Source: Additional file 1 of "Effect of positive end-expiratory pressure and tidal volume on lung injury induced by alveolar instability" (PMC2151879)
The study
The authors film alveoli at the lung surface in living, anaesthetised, ventilated Yorkshire pigs (25–35 kg), before and after surfactant is deactivated with the detergent Tween-20. They test how tidal volume and positive end-expiratory pressure (PEEP) affect alveolar mechanics and lung injury.

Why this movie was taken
It shows the normal lung, before any Tween, as the control. The chest is opened, and an epi-illumination in vivo microscope with a coverslip suction head is held on the pleural surface of the right diaphragmatic lobe by gentle suction (5 cmH2O). It is a single-panel colour video with no fluorescent marker described. The caption says each sphere is an individual alveolus. Only two dimensions are visible. Baseline ventilation was 12 cc/kg, PEEP 5 cmH2O, 15 breaths/min, but the settings used for this clip are not stated. No clock or scale bar is shown; frame interval and scale are unknown.

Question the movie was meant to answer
How do the size and shape of subpleural alveoli behave during tidal ventilation in the normal lung?

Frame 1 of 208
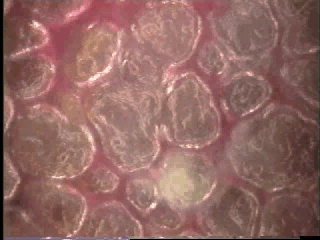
These are subpleural alveoli, the lung's terminal air sacs, seen through the visceral pleura of a living pig. Each is lined by thin type I cells for gas exchange and type II cells that secrete surfactant, and the septa between them carry a dense capillary network with elastin and collagen. Surfactant lowers surface tension most when its film is compressed at low volume, which keeps small alveoli from collapsing and lets neighbours of unequal size coexist; shared septa add mechanical support. How the lung takes in a tidal breath is debated: alveoli may enlarge, unfold, be recruited, or barely change while the ducts accommodate the volume. This control asks which behaviour the surface shows before Tween disables surfactant.

At this moment the alveoli are open and air-filled: most have smooth, rounded outlines, with bright rims where light reflects at the air–tissue interface. Small and large profiles sit side by side without evident collapse, as expected with working surfactant, although a flat view cannot give their true volumes. The tissue between them looks blood-rich, notably in the broad areas of the close-up, though individual capillaries are not resolved. One frame cannot tell whether the lung is at end-expiration or inflated.

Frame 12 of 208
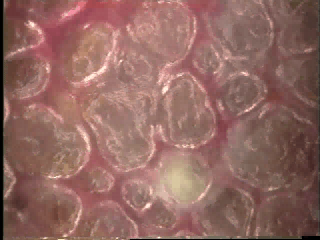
The alveoli keep their size and shape over this interval. The field slides steadily sideways as a unit, always the same way and by about a tenth of the central alveolus's width, while the neighbours hold their spacing and each rim keeps its curve, including a small inward kink in the right wall of the central alveolus. The central alveolus and its lobed partner keep the same notch between them, and the small alveoli near them stay open. This is tissue displacement rather than inflation. A smooth one-way slide without a rhythm is probably the lung slipping slowly under the suction head, not heartbeats or breaths passed to the tissue. The pale glow over one lower alveolus does not follow the tissue, so it is probably reflected light rather than fluid in that airspace.

No recruitment, collapse or clear expansion is visible. That fits alveoli kept stable by surfactant, PEEP and the tension of shared septa, but without a pressure trace or a known frame interval the lung may simply be in a pause of the breath. Suction may also restrain the pleura, and change in depth would be missed.

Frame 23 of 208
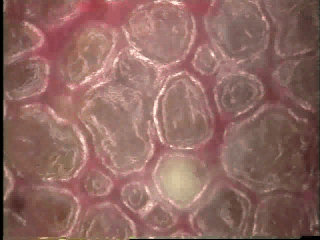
The septa at the centre change abruptly at the end of this interval, after a long steady stretch. The notch between the paired alveoli becomes, at about frame 22, a continuous wall running the full length of the right-hand one, and the large alveolus above them gains a complete lower border. The small inward kink in the central alveolus's right wall smooths out at the same moment. Several neighbours, including the one under the glow, also take on fuller, slightly more angular rims. Their profiles shift a little together but keep nearly the same width, so this is not clear inflation or recruitment of new airspaces.

Probably a ventilator-driven change in lung pressure altered how the pleura bulges against the coverslip, or moved it in depth, making septa already present reflect light. Slight septal stretching could add to the angular outlines and would also straighten a slack wall, but focus or tilt could produce them too. The breath phase remains unknown. The earlier notch was therefore probably an incompletely seen septum, not a fixed feature of the pair's shape.

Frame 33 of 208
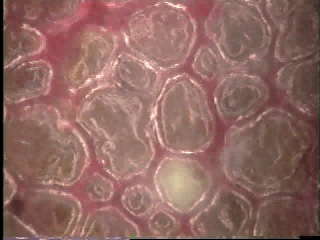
The alveoli stay open and fill out only slightly, while borders between neighbours become easier to see. The small alveolus above the large lobed one, whose lower edge had blended into it, gains a nearly complete rim early in the interval and keeps it. A small alveolus near the bottom also becomes distinctly round. Both sites already held air-filled profiles, so this looks more like existing septa coming into view than collapsed alveoli reopening.

A few profiles broaden modestly, such as the one to the right of the central alveolus, but the large neighbours barely change and the field drifts slightly downward. Probably the lung is in a slow part of inflation, with rising pressure tensing septa and pressing the pleura closer to the coverslip. A shift in depth could produce the same sharper rims and fuller outlines, so the breath phase is still unproven. Either way, no alveolus collapses or expands greatly, consistent with surfactant and septal tethering keeping unequal neighbours stable.

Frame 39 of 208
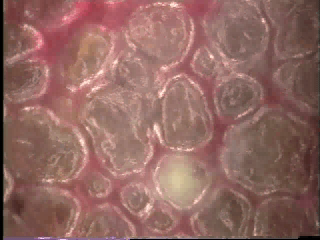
The alveoli probably begin to deflate here, undoing the change seen around frame 23. After a few nearly steady frames, the septa lose their bright outlines quickly toward the end. The central alveolus's left wall dims at frame 38 and by 39 has parted in its middle, leaving a bright end above and below, so the notch beside its lobed partner returns. The small alveolus above that partner blends into its neighbours, and the large one above loses its lower left border. All three spaces still look air-filled, so this is not collapse. The return of the same pattern supports existing septa moving in and out of view with the breath.

Profiles narrow only slightly, most noticeably in the central alveolus and some small ones, while the large neighbours barely change. Falling airway pressure would let septa recoil elastically and the pleura relax from the coverslip, though a tilt or depth shift could mimic this. Tissue near the upper left reddens, perhaps as less-compressed vessels refill, but changed lighting is equally possible.

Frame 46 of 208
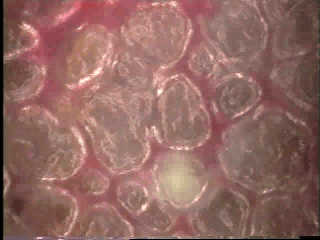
The alveoli appear to be in a slow continuation of the change that began near frame 39, with the lung surface relaxing while the airspaces stay open. The small alveolus near the bottom edge gradually loses its round rim, as does the one up and to the right of the central alveolus. The septum bounding the large right-hand alveolus also becomes fainter and more broken. The central alveolus and its large neighbours keep nearly the same width, drifting slightly together, so any deflation at this surface is small. The inward kink in the central alveolus's right wall, smoothed since about frame 22, forms again by frame 46, which would fit a wall going slack as septal tension falls.

The fading is not uniform: the amber-tinted alveolus at upper left gains a clearer left border as others lose theirs. That argues against simple whole-field defocus and suggests the pleura is tilting or changing contact with the coverslip locally, probably as lung pressure falls. The redness nearby fluctuates without a steady rise, which weakens my earlier suggestion of vessel refilling. Nothing collapses, consistent with surfactant and septal tethering, but expiration remains unproven.

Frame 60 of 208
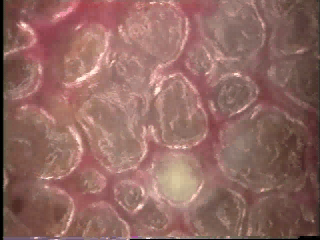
The alveoli settle into a nearly steady state here, with the slow change of the previous interval almost finished. The central alveolus, its lobed partner and the small round alveolus to the right keep essentially the same width and outline, and both the notch between the pair and the kink in the central alveolus's right wall persist. The tissue creeps sideways as a unit, smoothly and in one direction, by only a few percent of the central alveolus's width. That is probably the lung slipping slowly under the suction head rather than inflation, and no heartbeat-like shaking shows.

The remaining changes are small and local. The upper left corner of the lobed alveolus becomes better defined, and a strip of blood-rich tissue shows more clearly beside the large right-hand alveolus, whose profile may narrow very slightly. Both fit a pleura still relaxing as lung pressure falls, though tilt could do the same.

This is probably late expiration or the end-expiratory pause. If so, even the smallest alveoli remain open at low volume, as expected when surfactant and PEEP oppose collapse, but no pressure trace confirms the phase.

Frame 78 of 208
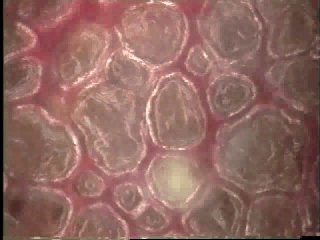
The alveoli probably begin a new inspiration at the end of this interval, after holding nearly still for most of it. The septal pattern first seen near frame 23 returns within about three frames: the central alveolus regains its full left wall, the notch beside its lobed partner closes, and the small alveolus above that partner regains a border with its larger neighbour. Rims also become more complete at the upper right and around the alveolus under the glow, and the kink in the central alveolus's right wall smooths out again.

This recurrence about 55 frames later, with a shorter sharp-rimmed phase and a longer quiet one, resembles ventilator timing and strengthens the reading of frames 39–75 as expiration and end-expiratory rest. Rising pressure probably tenses the septa, which would straighten a slack wall, and presses the pleura against the coverslip. The central alveolus and some small neighbours broaden modestly, while the large ones change little. Because air-filled profiles were already present, recruitment is unlikely, though a depth shift with each breath could exaggerate the apparent widening.

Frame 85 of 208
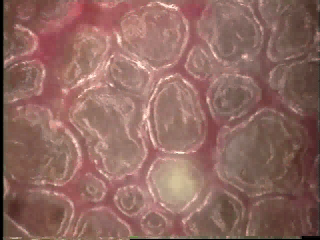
The alveoli continue the probable inspiration, now as a gradual filling-out rather than the abrupt switch near frame 78. The small alveolus above the lobed one separates from it step by step and ends with a nearly complete rim, while the small one near the bottom edge becomes round. Both repeat what happened in frames 23–33, which strengthens the reading of a reproducible, breath-linked cycle.

The size changes are modest: the central alveolus lengthens slightly, and the round one to its right and a small one at the left margin broaden, while the large neighbours barely grow. The field also drifts slightly downward, as in the earlier cycle. Rising pressure is probably tensing the septa and pressing the pleura against the coverslip, with much of the breath perhaps accommodated in ducts or in depth, unseen here. Air-filled profiles were already present at both sites, so recruitment remains unlikely, although better contact or focus could account for some of the widening.

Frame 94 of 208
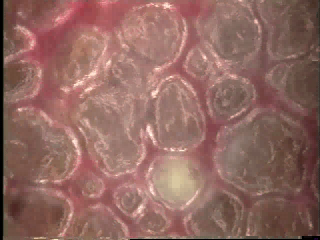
The alveoli probably pass from inspiration into expiration here, repeating the change near frame 39 about 55 frames later. They hold their outlines until about frame 89. The small alveolus above the lobed one then blurs into it by frame 91, while the central alveolus still has its full left wall. By frame 93 that wall has broken and the notch has returned, and the large alveolus above has lost its lower left border. Onset and loss of the septal pattern now both recur at about the same spacing, which strongly suggests a ventilator-driven cycle.

The central alveolus, the round one to its right and a small one at lower left narrow slightly, while the large neighbours barely change. Falling pressure probably lets elastic septa recoil and the pleura ease from the coverslip, though tilt or depth may exaggerate the narrowing. The blended spaces still look air-filled, so septa are leaving view rather than alveoli collapsing. Tissue along the top reddens again, which keeps vessel refilling possible but unproven.

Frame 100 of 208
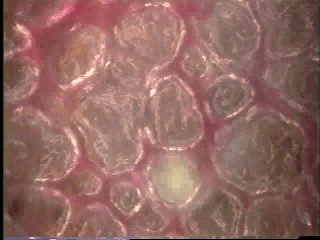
The alveoli continue the slow, late part of the probable expiration, repeating what they did in frames 39–46. The small alveolus near the bottom edge and the one up and to the right of the central alveolus gradually lose their rims, and the border of the large right-hand alveolus becomes patchier. Over the same frames the amber-tinted alveolus gains a clearer left edge. Because this mix of fading and sharpening has now recurred, it is probably a reproducible, breath-linked tilt or local easing of the pleura from the coverslip, rather than random defocus.

True size change remains small. The central alveolus keeps nearly the same width, though its right wall takes on a slight inward bend, perhaps as septal tension falls, and the small alveolus at lower left looks less round. Every airspace still looks open, consistent with surfactant and septal tethering resisting collapse as pressure falls. The redness along the top shows no steady rise, so vessel refilling gains no support.

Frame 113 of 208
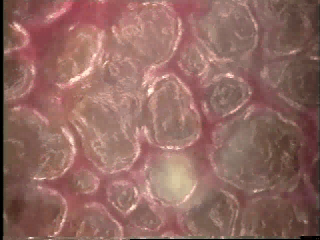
The alveoli settle into the quiet phase of the cycle, probably late expiration or end-expiratory rest, as they did in frames 46–60. The lobed alveolus, its small lower neighbours and the large right-hand alveolus keep nearly the same size and spacing while the tissue creeps slowly sideways as a unit, in one direction. Even the smallest airspaces stay open at what is probably the lowest volume of the breath, as expected with surfactant, PEEP and septal tethering.

The remaining changes are slow and local. The central alveolus keeps the kink in its right wall, slightly deeper than at frame 100 and much as it was in the previous rest, without narrowing overall, and the upper left border of the lobed alveolus becomes clearer. Lower septal tension could let a wall buckle slightly where it meets a neighbouring septum, so the surface may adjust more by shape than by area. A slight tilt could also reveal a fold already present, and neither change shows collapse.

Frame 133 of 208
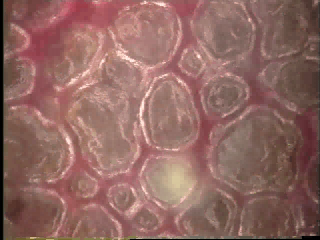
The alveoli probably start a third inspiration at the very end of this interval, after an end-expiratory rest in which the septal pattern barely changes. Between about frames 130 and 133, the central alveolus regains its full left wall, closing the notch beside its lobed partner. The large alveolus above regains its lower border, and the alveolus under the glow regains its upper rim. Onsets near frames 23, 78 and 133 are about 55 frames apart, with the sharp-rimmed phase taking under a third of each cycle, as expected of a ventilator.

The kink in the central alveolus's right wall also smooths out, which supports septal tension rising with pressure, although flattening against the coverslip could do the same. Its new left rim lies outside an older contour that persists within, so much of its apparent widening is probably wall coming into view. Large neighbours barely change, and no closed airspace clearly opens, so this again argues against recruitment.

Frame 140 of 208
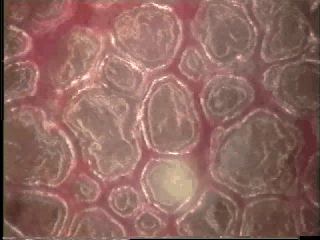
The alveoli continue the probable third inspiration, filling out gradually after the quick onset near frame 133. The small alveolus above the lobed one separates from it over several frames, with most of its rim visible by about frame 137 and nearly all by 140, while the small one near the bottom edge becomes round. The same order in three cycles suggests that each airspace returns to much the same configuration with every breath, as expected of elastic septa with working surfactant.

Expansion is modest and uneven. The round alveolus right of centre broadens by roughly a tenth, the central one lengthens slightly, and the large right-hand neighbour barely grows. Rising pressure probably tenses the septa, but the round alveolus's outer rim spreads while its inner contour hardly changes, so part of the widening could be wall flattening against the coverslip. The newly bordered spaces were already air-filled, so recruitment remains unlikely.

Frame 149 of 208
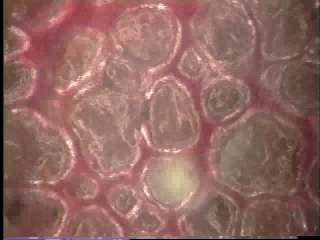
The alveoli probably begin their third expiration here, about 55 frames after the onset near frame 94, giving up most of the small enlargement just gained. They hold their outlines until about frame 143. The small alveoli then fade first: the one near the bottom edge loses its round rim by about frame 145, and the one above the lobed alveolus blurs through frame 147. The central alveolus keeps its left wall until then, but by frame 149 it has broken and the notch is back.

The round alveolus right of centre narrows by roughly a tenth, and the small ones at the left margin also shrink slightly, with more blood-rich tissue showing around the round one. Large neighbours barely change. Falling pressure probably lets stretched septa recoil and the pleura ease from the coverslip. The central alveolus mainly loses its outer rim while its inner contour persists, so contact or depth probably exaggerates its narrowing. The blended spaces still look air-filled, which argues against collapse.

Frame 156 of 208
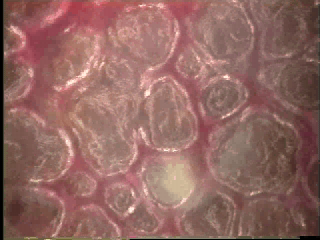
The alveoli continue the slow, late part of the probable third expiration, easing back towards their resting configuration without any airspace closing. The central alveolus keeps nearly the same length and width, but its right wall changes from a smooth curve to a slight inward kink, seen most clearly at the end. This bend also formed at the same stage of the earlier breaths, by frames 46 and 100, and smoothed out at each onset near frames 23, 78 and 133, so it probably marks a reversible loss of septal tension, although changing tilt could reveal a fold already there.

The small alveolus up and to the right of the central one loses its distinct rim again. Between the amber-tinted alveolus and the lobed one, a short second rim shrinks to fragments while blood-rich tissue and the lobed alveolus's upper left corner become clearer. Probably the airspace margins recoil or ease from the coverslip, exposing tissue between them; increased blood filling is not needed to explain it. Large neighbours barely change, consistent with surfactant and septal tethering.

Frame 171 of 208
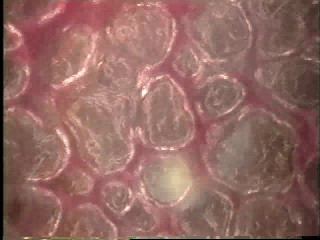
The alveoli settle into what is probably a third end-expiratory rest, with every airspace still open. The central alveolus and the round one to its right keep nearly the same width while the tissue creeps sideways as a unit, smoothly and in the same direction as before. The notch and the kink in the central alveolus's right wall both persist, so each breath seems to return these walls to the same resting shape.

The remaining change is slow and local. The lobed alveolus's left margin shows more clearly as two lines with a thin band of tissue between them, while blood-rich tissue shows beside the large right-hand alveolus, whose profile narrows by only a few percent at most. Slight recoil of the airspace margins, or pleura easing from the coverslip, could explain both, as could tilt. The small lower alveoli stay open too, consistent with surfactant, PEEP and septal tethering preventing collapse at low volume.

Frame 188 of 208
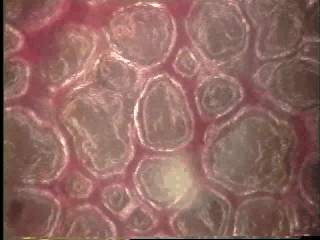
The alveoli probably begin a fourth inspiration at the very end of this interval, again about 55 frames after the last, following a rest in which they barely change through frame 182. The central alveolus's left wall returns from its ends: by frame 185 a short segment has grown up from the lower edge of the notch, and by 188 it has joined the upper part into one continuous rim. This end-to-end closure suggests a contact line or fold spreading along an existing septum as pressure rises, rather than a closed airspace popping open, although a changing tilt could look similar.

By frame 188 the large alveolus above has also regained its lower border, the small one up and to the right of the central alveolus has a full rim, and the kink in the central alveolus's right wall has smoothed, as rising septal tension would predict. The central alveolus looks roughly a tenth wider, but its inner contour moves less, so part of that is probably rim coming into view. Large neighbours barely grow.

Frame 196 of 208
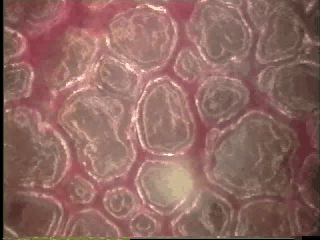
The alveoli continue the probable fourth inspiration, again with a slow filling-out after the fast onset. The small alveolus above the lobed one is bordered first along the edge it shares with the large alveolus above, from the start of the interval, and its lower border closes last, by about frame 194. The small one near the bottom edge becomes round over the same frames. This edge-by-edge closure resembles the central alveolus's wall at frames 185–188 and fits a septum gradually meeting the pleural plane better than a closed airspace popping open, since air-filled profiles were already present.

Expansion stays modest and uneven. The round alveolus right of centre and small ones at the lower left and left margin broaden by roughly a tenth, while the central alveolus and large neighbours barely widen. The blood-rich bands between profiles lose some of their visible area. The lobed alveolus's upper left margin becomes smoother and more complete, probably as rising pressure tenses it, though flattening against the coverslip or a depth shift could contribute. Four similar cycles support stable, reversible behaviour in surfactant-replete lung.

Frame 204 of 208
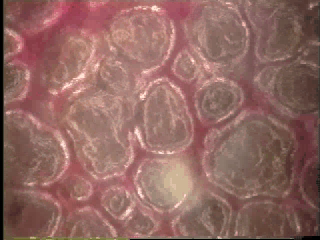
The alveoli probably begin their fourth expiration here, about 55 frames after the third, and reverse the order in which they filled. The small alveolus above the lobed one and the one near the bottom edge, last to gain full rims, fade first, from about frames 197 to 201. The central alveolus's left wall, among the first to appear, holds through frame 201. By 203 it has parted in the middle, leaving two bright ends beside the notch, the reverse of its end-to-end closure at frames 185–188.

This last-in, first-out order suggests that each septum meets the pleural plane above its own pressure, and leaves it as pressure falls and elastic walls recoil; tilt could mimic this. The round alveolus right of centre narrows by roughly a tenth, while the central alveolus's inner contour and large neighbours barely change. The blended spaces still look air-filled, so surfactant-replete alveoli again deflate slightly without visible collapse.

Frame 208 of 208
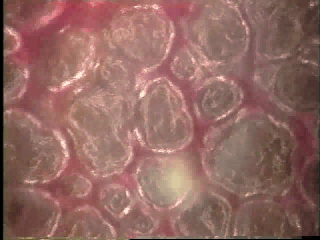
The alveoli continue the probable fourth expiration, in the slow easing that follows the quick loss of septal outlines, and every airspace still looks open when the movie ends. The small alveolus up and to the right of the central one gradually loses its rim, while the short second rim between the amber-tinted and lobed alveoli shrinks to fragments. The lobed alveolus's upper left corner becomes clearer over the same frames, and a short piece of edge appears at the amber-tinted one's upper left. The central alveolus keeps its size, but the kink in its right wall is returning, probably as septal tension falls; tilt remains an alternative.

Across four cycles, alveoli returned to the same shapes with no visible collapse or recruitment. The largest clear change was in the round alveolus right of the central one, whose outer rim spread by about 10–15% in each dimension, while the central alveolus lengthened by about 5% and the large right-hand one changed by a few percent. This supports stability from surfactant, septal tethering and perhaps PEEP. Most tidal volume may be accommodated in ducts, in depth or elsewhere, although suction may also limit surface motion.

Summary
Subpleural alveoli are air sacs sharing elastic, capillary-rich septa. Surfactant lowers surface tension as airspaces shrink, and the septa tether neighbours, so small and large alveoli can stay open together. Here the alveoli go through a repeating cycle of 55 frames, very probably the ventilator's breath, though no pressure trace confirms it. In the companion movie after Tween, airspaces open widely for a similarly brief part of a cycle of almost the same length, which supports reading the short sharp-rimmed phase as inspiration. In each inspiration (onsets near frames 22, 77, 132 and 187), septal outlines become complete within a few frames: the notch beside the central alveolus closes, and over the next 5–10 frames small neighbours gain full rims. In each expiration (left wall lost near 38, 93, 148 and 202), these outlines fade, then slow easing leads to a long rest (clearest at 46–75, 100–130 and 156–182). The round alveolus beside the central one gains about 10–15% in each dimension, the central one lengthens by about 5%, and the large right-hand one barely changes. Visible blood-rich tissue shrinks by about a fifth, while the tissue network as a whole stretches by no more than about 1–2%. The same notch and airspaces recur at frames 46, 100, 156 and 208, while the tissue creeps smoothly sideways by about half the central alveolus's width over the movie. No collapse or reopening is visible.

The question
In this field, normal alveoli remain open, change apparent diameter by about 15% at most where outlines are clear, and return to nearly the same shape after every breath. Frames 77–94, 132–149 and 187–204 show the cycle; frames 46, 100, 156 and 208 show the matching resting state. After Tween, in the companion movie, most profiles vanish for most of each cycle, so this stability probably depends largely on surfactant, with septal tethering and perhaps PEEP contributing. The answer is partial: the two-dimensional behaviour is clear, but volume is not visible and changing contact or focus may exaggerate widening. Suction may restrain the surface: in earlier work cited in PMC2206429, alveolar size changed by 1.1% per breath with suction and 8.3% without. Ventilator settings are unknown, and this is one field.

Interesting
1. Septal outlines appear and disappear in a repeatable order: small alveoli gain rims last and lose them first (frames 132–149, 187–204). Each septum may meet the pleural plane above its own pressure. A wall crossing the viewed plane can mimic recruitment (PMC11434049). The order is fairly certain, the mechanism is not. Optical coherence tomography synchronised with airway pressure could separate septal motion from tilt.

2. The central alveolus's right wall kinks in every rest, including the opening frames (1–20, 46–75, 100–130, 156–182), and smooths at all four onsets. This may be reversible buckling as septal tension falls. Confidence is moderate, because a fold could simply be revealed. Stepping PEEP and tracking wall curvature in depth would test it.

3. Neighbours respond unequally: the round alveolus right of the central one spreads by 10–15%, while large ones barely change. In intact mice, alveoli also inflated unequally, by 0 to about 25% (PMC4348649). Local differences in elastin, collagen or duct connection could cause this. But profiles grow mostly at the expense of the visible tissue between them, and the round alveolus's inner contour hardly moves, so flattening against the coverslip may explain much of it. Confidence is low. Varying suction, then staining the mapped field for matrix fibres, would help.

